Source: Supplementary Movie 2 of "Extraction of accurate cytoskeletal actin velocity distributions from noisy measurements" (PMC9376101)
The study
The authors sparsely label actin filaments in living cultured human cells, track the fluorescent spots (speckles), and use statistics that account for localization error to estimate how filaments move in different parts of the cell, such as stress fibers (bundles of crosslinked actin and myosin) and the cortex (a thin actin mesh under the membrane).

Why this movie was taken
It illustrates the speckle detection and filtering steps. One live human foreskin fibroblast (HFF) is labeled with a low dose of SiR-actin (white), a far-red probe that fluoresces strongly when bound to filamentous actin. TIRF microscopy shows only the bottom of the cell (<200 nm). Circles mark speckles tracked by QFSM software: green if they then pass Gaussian subpixel localization, magenta if they fail. The images were denoised with noise2void. Single panel; 60 frames, one every 2 s (clock 0 to 118 s), 300 ms exposures. Scale bar 10 µm. No drug treatment is mentioned for this movie.

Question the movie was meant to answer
Where in the cell, and when during the recording, can individual actin speckles be tracked and precisely localized?

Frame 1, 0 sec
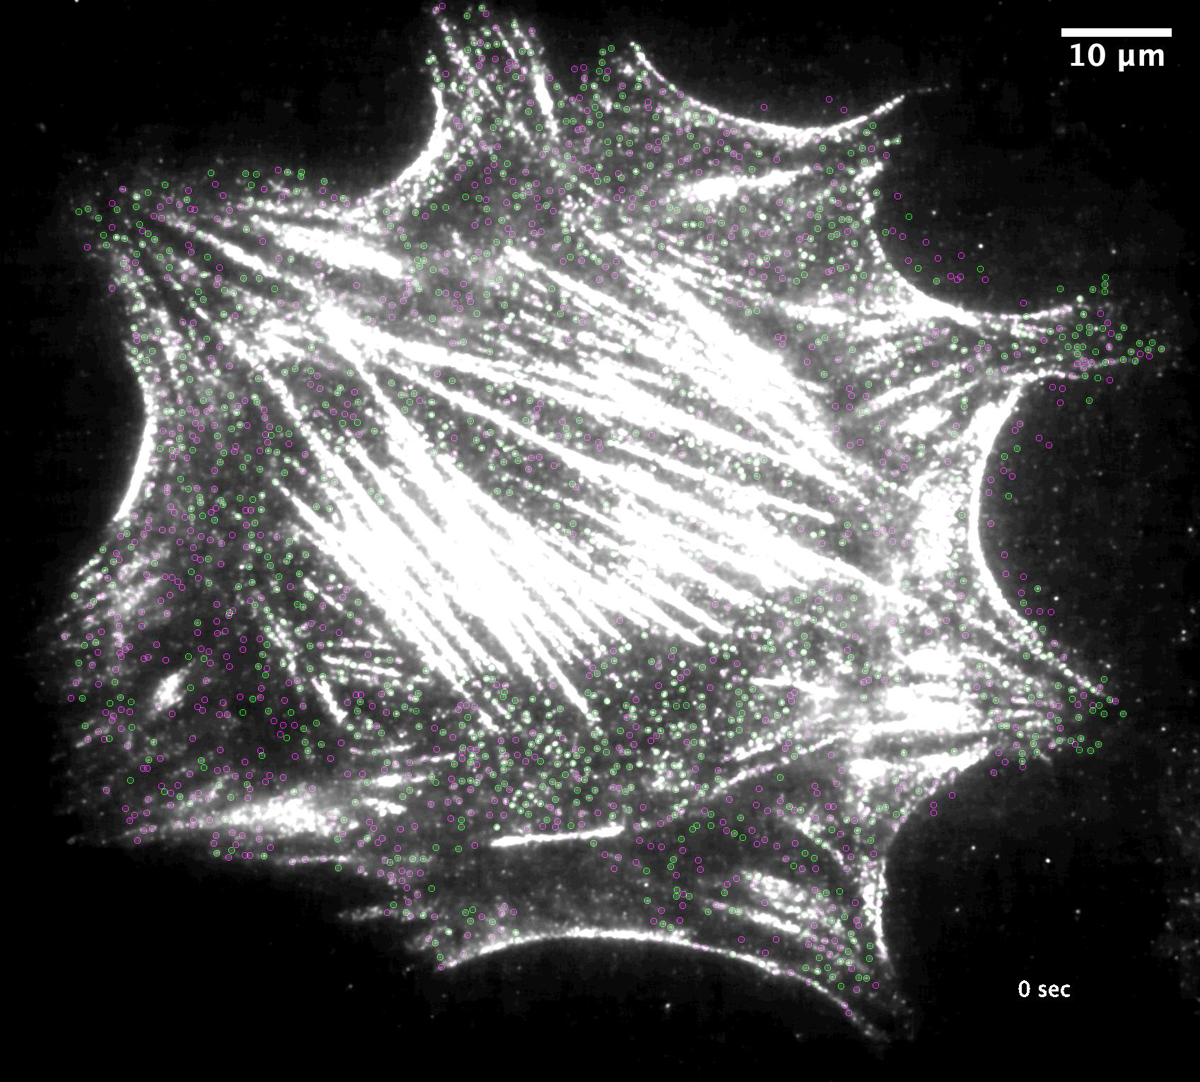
This fibroblast is pulling on its substrate through a contractile actin skeleton. In fibroblasts, myosin II slides crosslinked filaments within stress fibers, and focal adhesions usually anchor the fiber ends. Between the fibers, a thin cortical mesh under the membrane turns over by polymerization and disassembly while motors tug on it. A low dose of SiR-actin, a jasplakinolide-derived probe, binds only some sites on F-actin, so local clusters of label appear as speckles whose displacement reports filament movement and whose loss can mean disassembly, probe unbinding or bleaching.

At time zero the cell is well spread and evidently under tension: thick, roughly parallel stress fibers cross its ventral center, and its edge bows inward in smooth arcs lined with actin between pointed corners, as expected when contractility pulls a margin held at discrete, probably adhesive, sites. Shorter bundles run into several of these corners. No broad lamellipodium is evident.

Filament density decides what can be followed. About 1,500 speckles are tracked and roughly half pass localization. They stand apart in the sparse cortex beyond the central fiber ends and in the corners, where many pass, although failures are interspersed. Inside the thickest bundles, labeled sites merge and almost no circles appear. Several circles, about a third of them passing, lie beyond two of the concave edges, so probably are not cortical filaments. Motion cannot be judged yet.

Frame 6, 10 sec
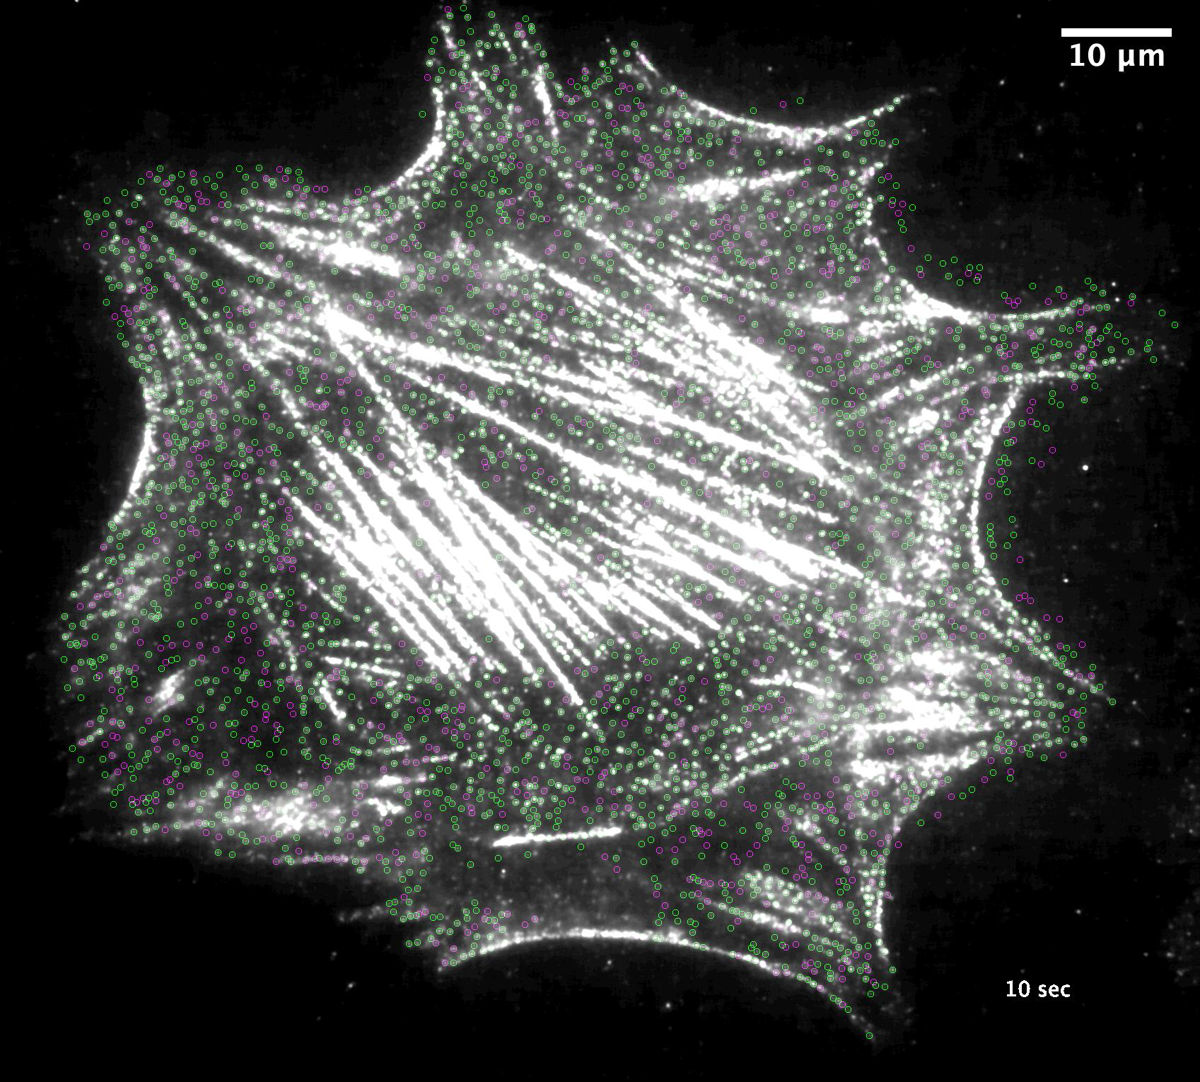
The fibroblast holds its contractile architecture steady over these ten seconds: the central stress fibers keep their course and end positions, and the concave edges stay put between the same corners. The speckle pattern is not static, however. On average, actin in the outer 12 µm of the cell creeps inward at about 2.5 nm/s, too little to see by eye in 10 s, while the center barely moves. An inward creep behind a fixed edge resembles the slow lamellar flow of other cultured cells (about 0.3 µm/min in U2OS, PMC3726642), which needs myosin; myosin is not imaged here.

SiR-actin signal falls progressively across the whole cell, in fibers, edge arcs and cortex alike. Because the fibers neither retract nor break, this is more likely bleaching of the probe than actin disassembly, though some probe unbinding could contribute. With fewer bright labels overlapping, thick bundles resolve into narrower, beaded strands; the beads probably mark sparse label clusters rather than sarcomere-like units.

Tracked speckles rise from about 1,550 to 2,450 in the first 2 s and to about 3,000 by 10 s, mainly in cortex, and the passing share rises from half to about seven in ten. The first jump is too abrupt for label thinning and probably reflects tracks needing more than one frame. The brightest fiber cores remain unresolved, and passing circles lie beyond the concave edges.

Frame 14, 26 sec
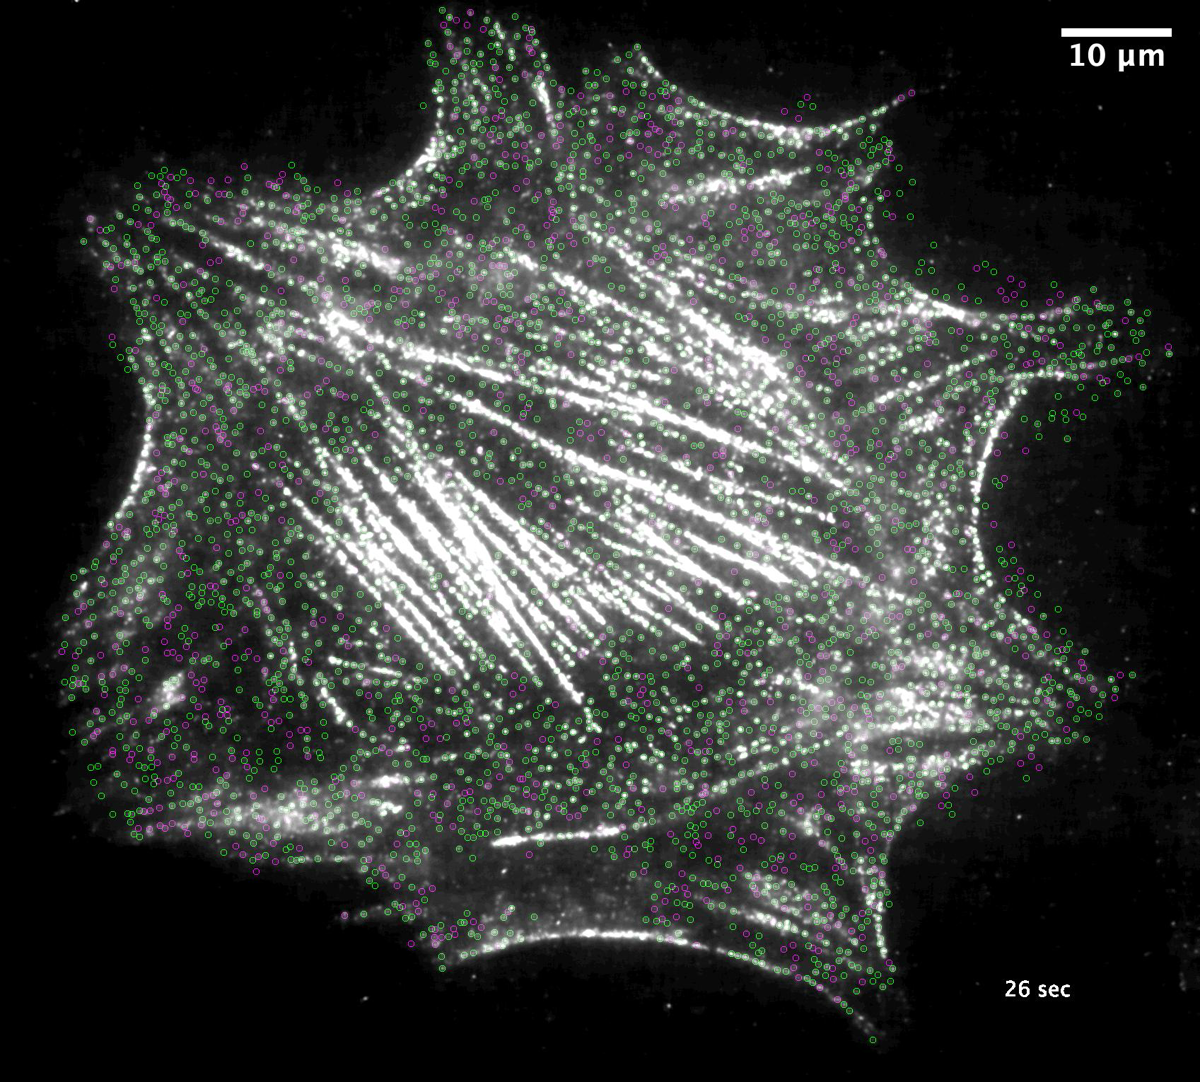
The fibroblast remains in near-isometric contraction. Its central stress fibers keep their lengths, directions and end positions, and the edge arcs hold the same curvature, so no net shortening or anchor slippage is visible over these 16 seconds. Myosin could still be moving filaments within the bundles, since fiber outlines do not report that.

SiR-actin signal keeps falling gradually in fibers, arcs and cortex together. Cortical actin generally exchanges faster than stress-fiber actin, so a loss shared by both, with architecture intact, further favors bleaching over disassembly. The thinning of fibers into beaded strands therefore probably reflects fewer active labels, not loss of filaments.

This sparser labeling opens parts of the fibers to tracking: the broad bundle on the side of the central array nearest the concave edges now breaks into separate speckles, many passing localization, while the thickest cores stay merged. Cortical speckles remain plentiful, but their changing pattern could combine filament movement, actin turnover and label loss. Circles still appear just beyond the edge.

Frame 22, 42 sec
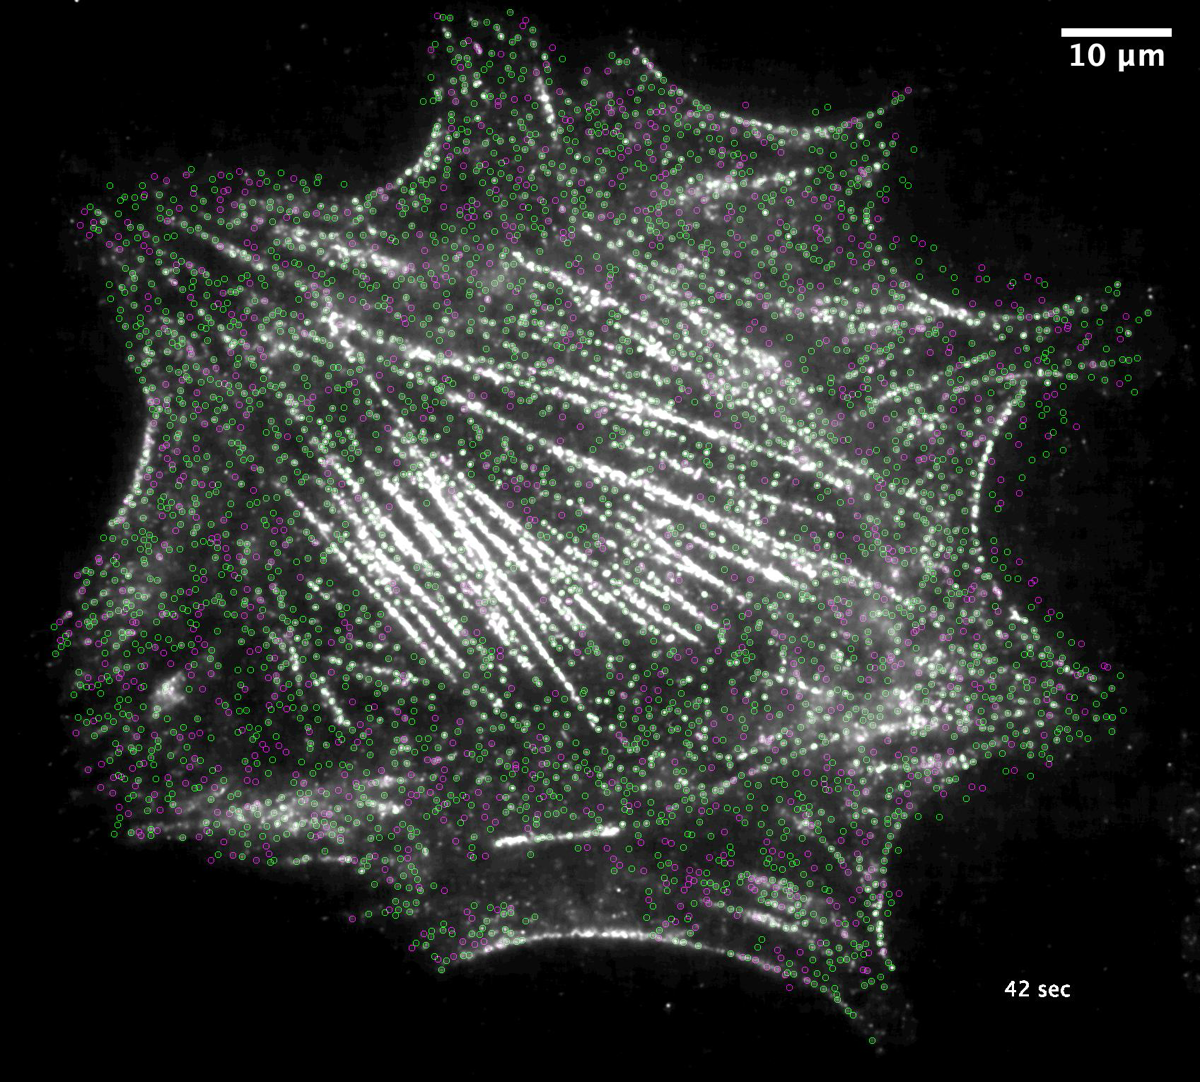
The fibroblast still holds its contractile load without visibly shortening: central stress fibers keep their ends and angles, and the edge arcs keep their curvature. Beneath that fixed outline, the outer actin keeps creeping inward at about 2.5 nm/s, roughly 40 nm in 16 s, while the center moves much less. Flow this slow cannot reshape the cell in the interval, and continuous replacement of filaments near the margin could let it run without the edge retreating.

The SiR-actin loss continues gradually, without a sudden local drop, as expected if bleaching dominates. The fiber-rich corner on the side of the large concave edge, hazy before, now separates into distinct speckles, as do several central fibers and stretches of the arcs, so tracking reaches further into dense actin. The cores of the steep parallel fibers still merge.

The strip between the isolated short bundle and the long arc beside it carries faint but separate actin speckles, yet almost none is circled, and the empty zone has a sharp border. Elsewhere in the cortex most comparable speckles are circled. This area was therefore probably left out of the tracking, so its lack of circles says little about its cortex. Circles beyond the cell margin persist, many passing, so localization still cannot certify a filament.

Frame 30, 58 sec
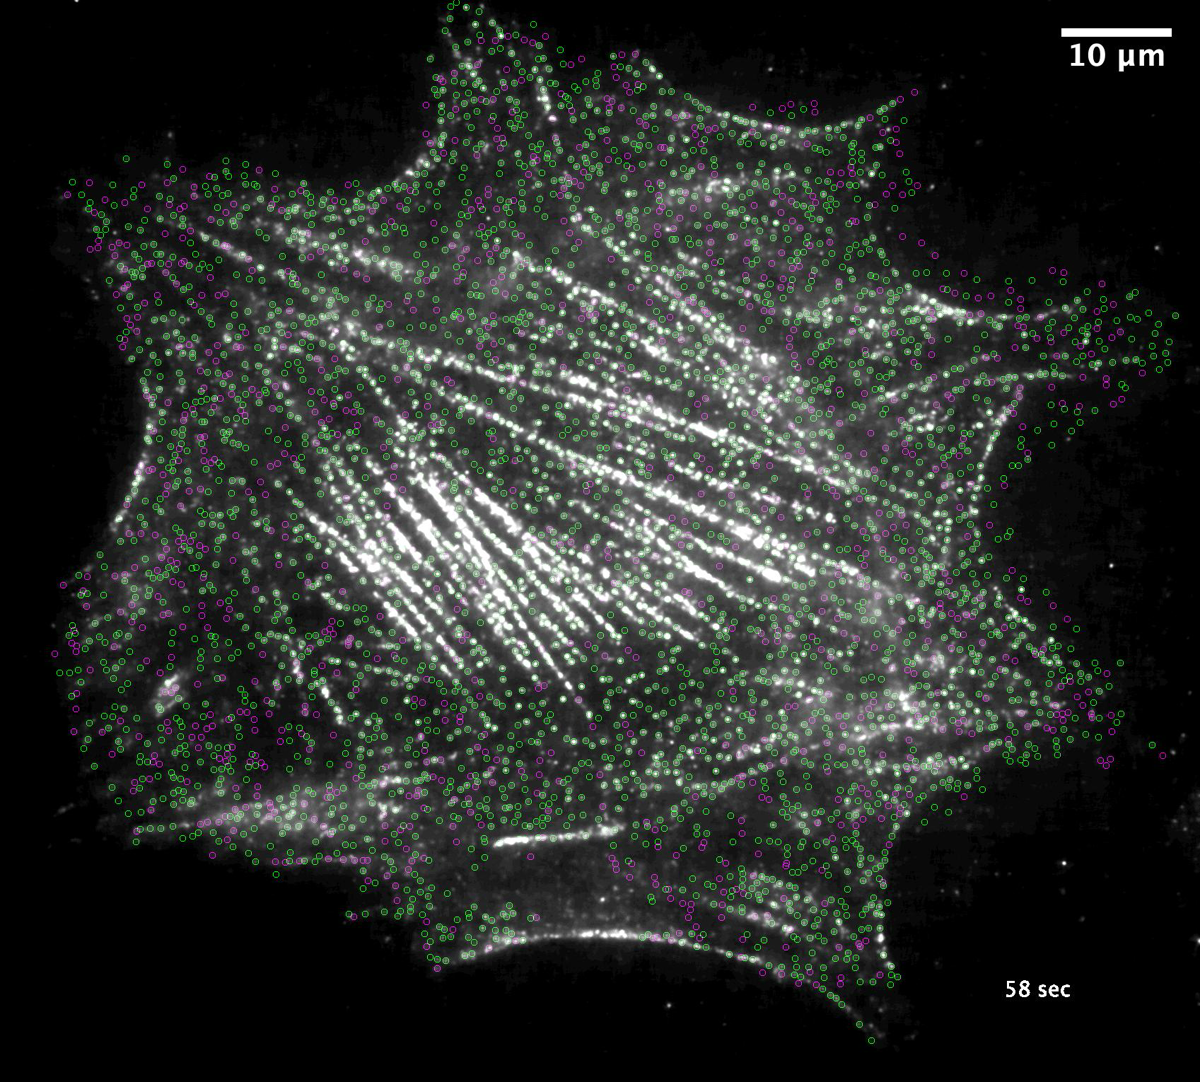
The fibroblast continues near-isometric contraction: its central stress fibers keep their ends and angles, and its concave edges stay strung between the same corners, with no visible break or retraction. Force is therefore still balanced by anchorage at this scale, while the slow inward creep of the outer actin continues.

SiR-actin loss is no longer even across the cell. The arcs along the sides lose roughly a fifth to a third of their signal in these 16 seconds and thin to scattered beads, whereas the isolated short bundle and the middle of the long arc facing it lose only about 5%, although their brightest parts are clipped and hide some loss. Different fractional losses mean that simple uniform bleaching of unequal actin amounts is not enough. Uneven illumination, or faster exchange of actin or probe in the side arcs, could add to it; neither is measured here. The isolated bundle is already beaded along much of its length, with a few passing speckles, and stays continuous mainly at one end.

Tracking gains follow: the upper central fibers yield more separate, passing speckles, as do the arcs, and the steep array begins to separate along parts of its fibers. Failures remain interspersed in the cortex, where the failing detections are much fainter than the passing ones.

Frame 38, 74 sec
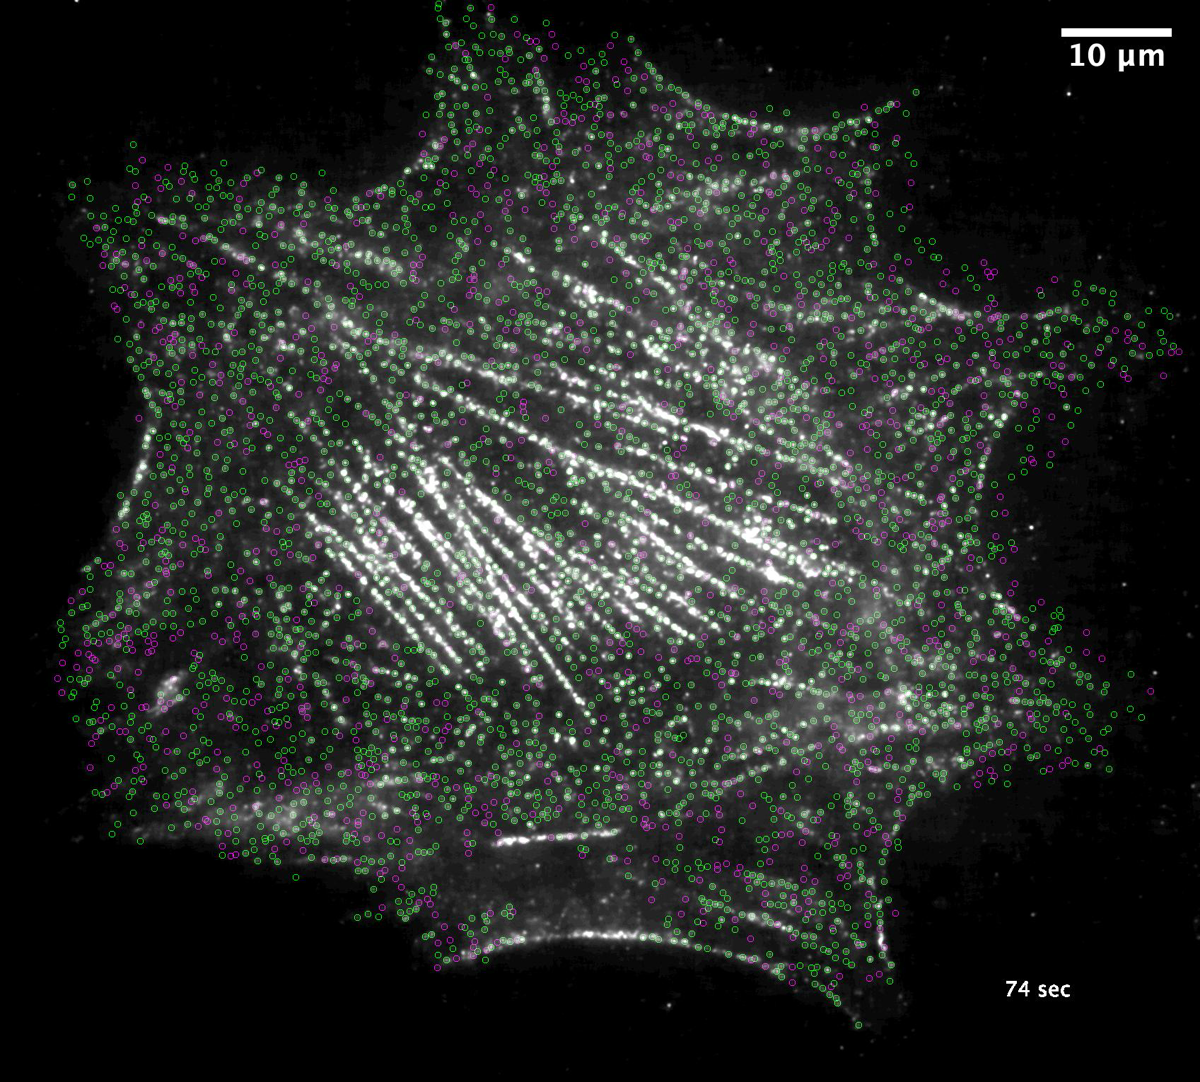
The fibroblast is still bearing tension without shortening: the central stress fibers keep their courses and the concave edges remain strung between the same corners, so contractile force and anchorage stay balanced at this scale, with the outer actin still creeping inward at about 2.5 nm/s and the center almost still.

As active SiR-actin continues to fall, beading of the isolated short bundle, already present along much of it at 58 s, deepens at unchanged length while its signal drops by about an eighth. Bleaching explains this more simply than filament loss, since the bundle neither shortens nor breaks. The middle of the long arc facing it is still nearly continuous. The far ends of some long central fibers fade into scattered speckles on the same line, which looks like label thinning rather than retraction, although local disassembly is possible.

Tracking now reaches more of the steep fibers, but their brightest strands still merge. Bead patterns along fibers differ from 16 s ago mainly because beads appear and vanish in place: those that persist run nearly straight through time, so bulk sliding along the central fibers is at most a few nanometers per second. Probe exchange, bleaching or filament turnover more likely renews the pattern.

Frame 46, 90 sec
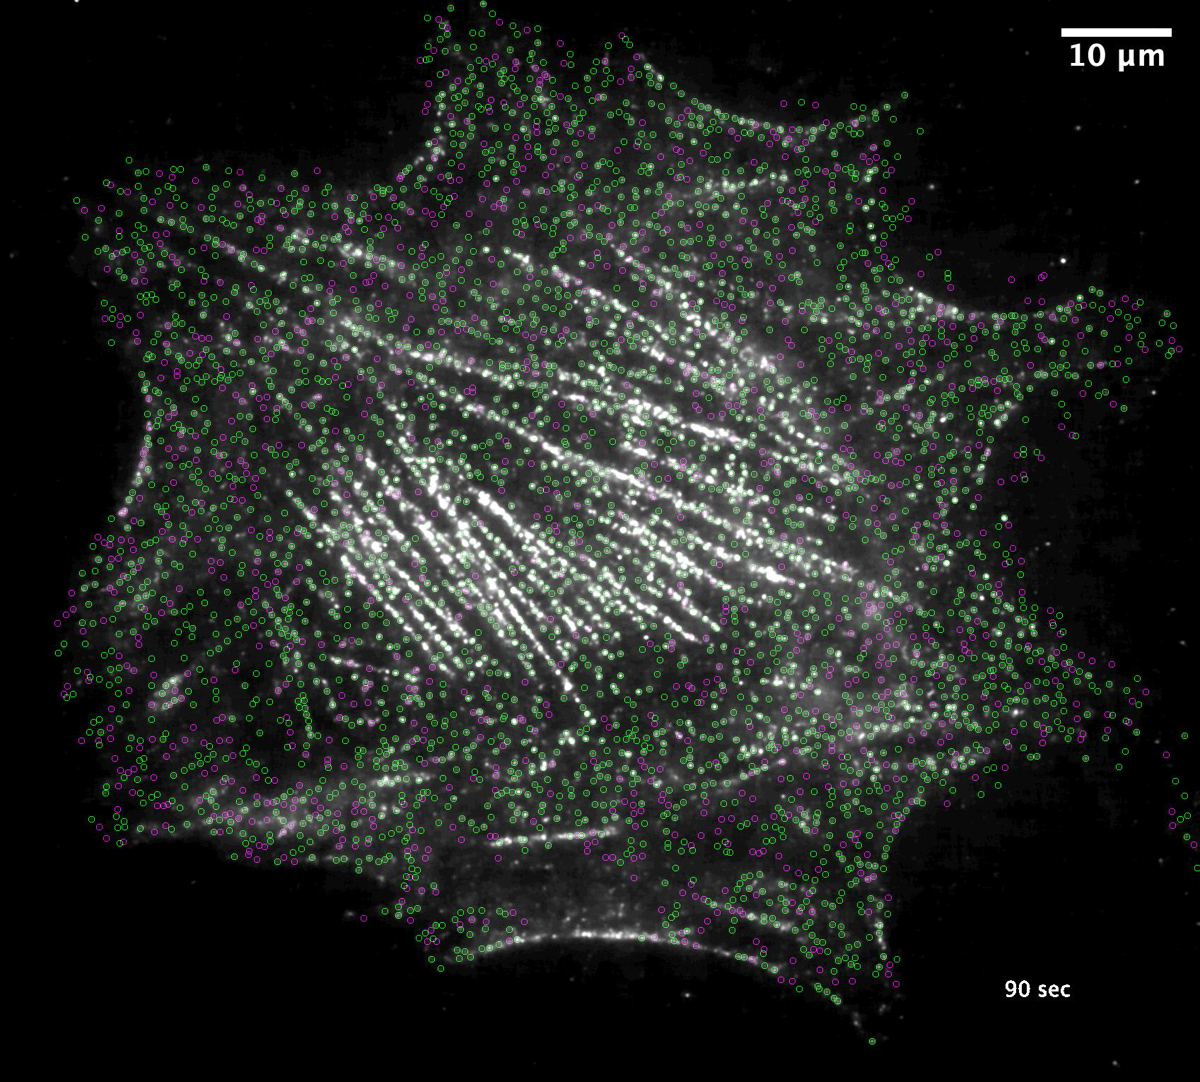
The fibroblast keeps carrying load at constant shape. Its central stress fibers hold their angles and end positions, and its edge arcs hold their curvature, so contraction remains isometric at this scale, while the outer actin still creeps inward at about 2 nm/s.

Beads still lie along the long upper central fibers, including the thin stretch toward the cell corner, on the lines they occupied at 74 s. This favors label thinning over disassembly or retraction there. In one central fiber, a bright cluster fades early in the interval while the fiber around it stays aligned. Bleaching, probe unbinding or local filament turnover could explain that, and no snapped or shortened bundle accompanies it.

Tracking is at its richest in this interval, near 4,900 speckles at about 84 s. The upper central fibers now resolve into rows of mostly passing speckles, but the brightest cores still merge. In the hazy patch beyond the central fiber ends, about half the detections fail at 90 s, against a fifth at 74 s. Dim, overlapping or slightly raised actin may give poor peaks there, though one frame could be a fluctuation. Passing circles also appear well outside the cell, where they cannot be reporting cortical actin of this fibroblast.

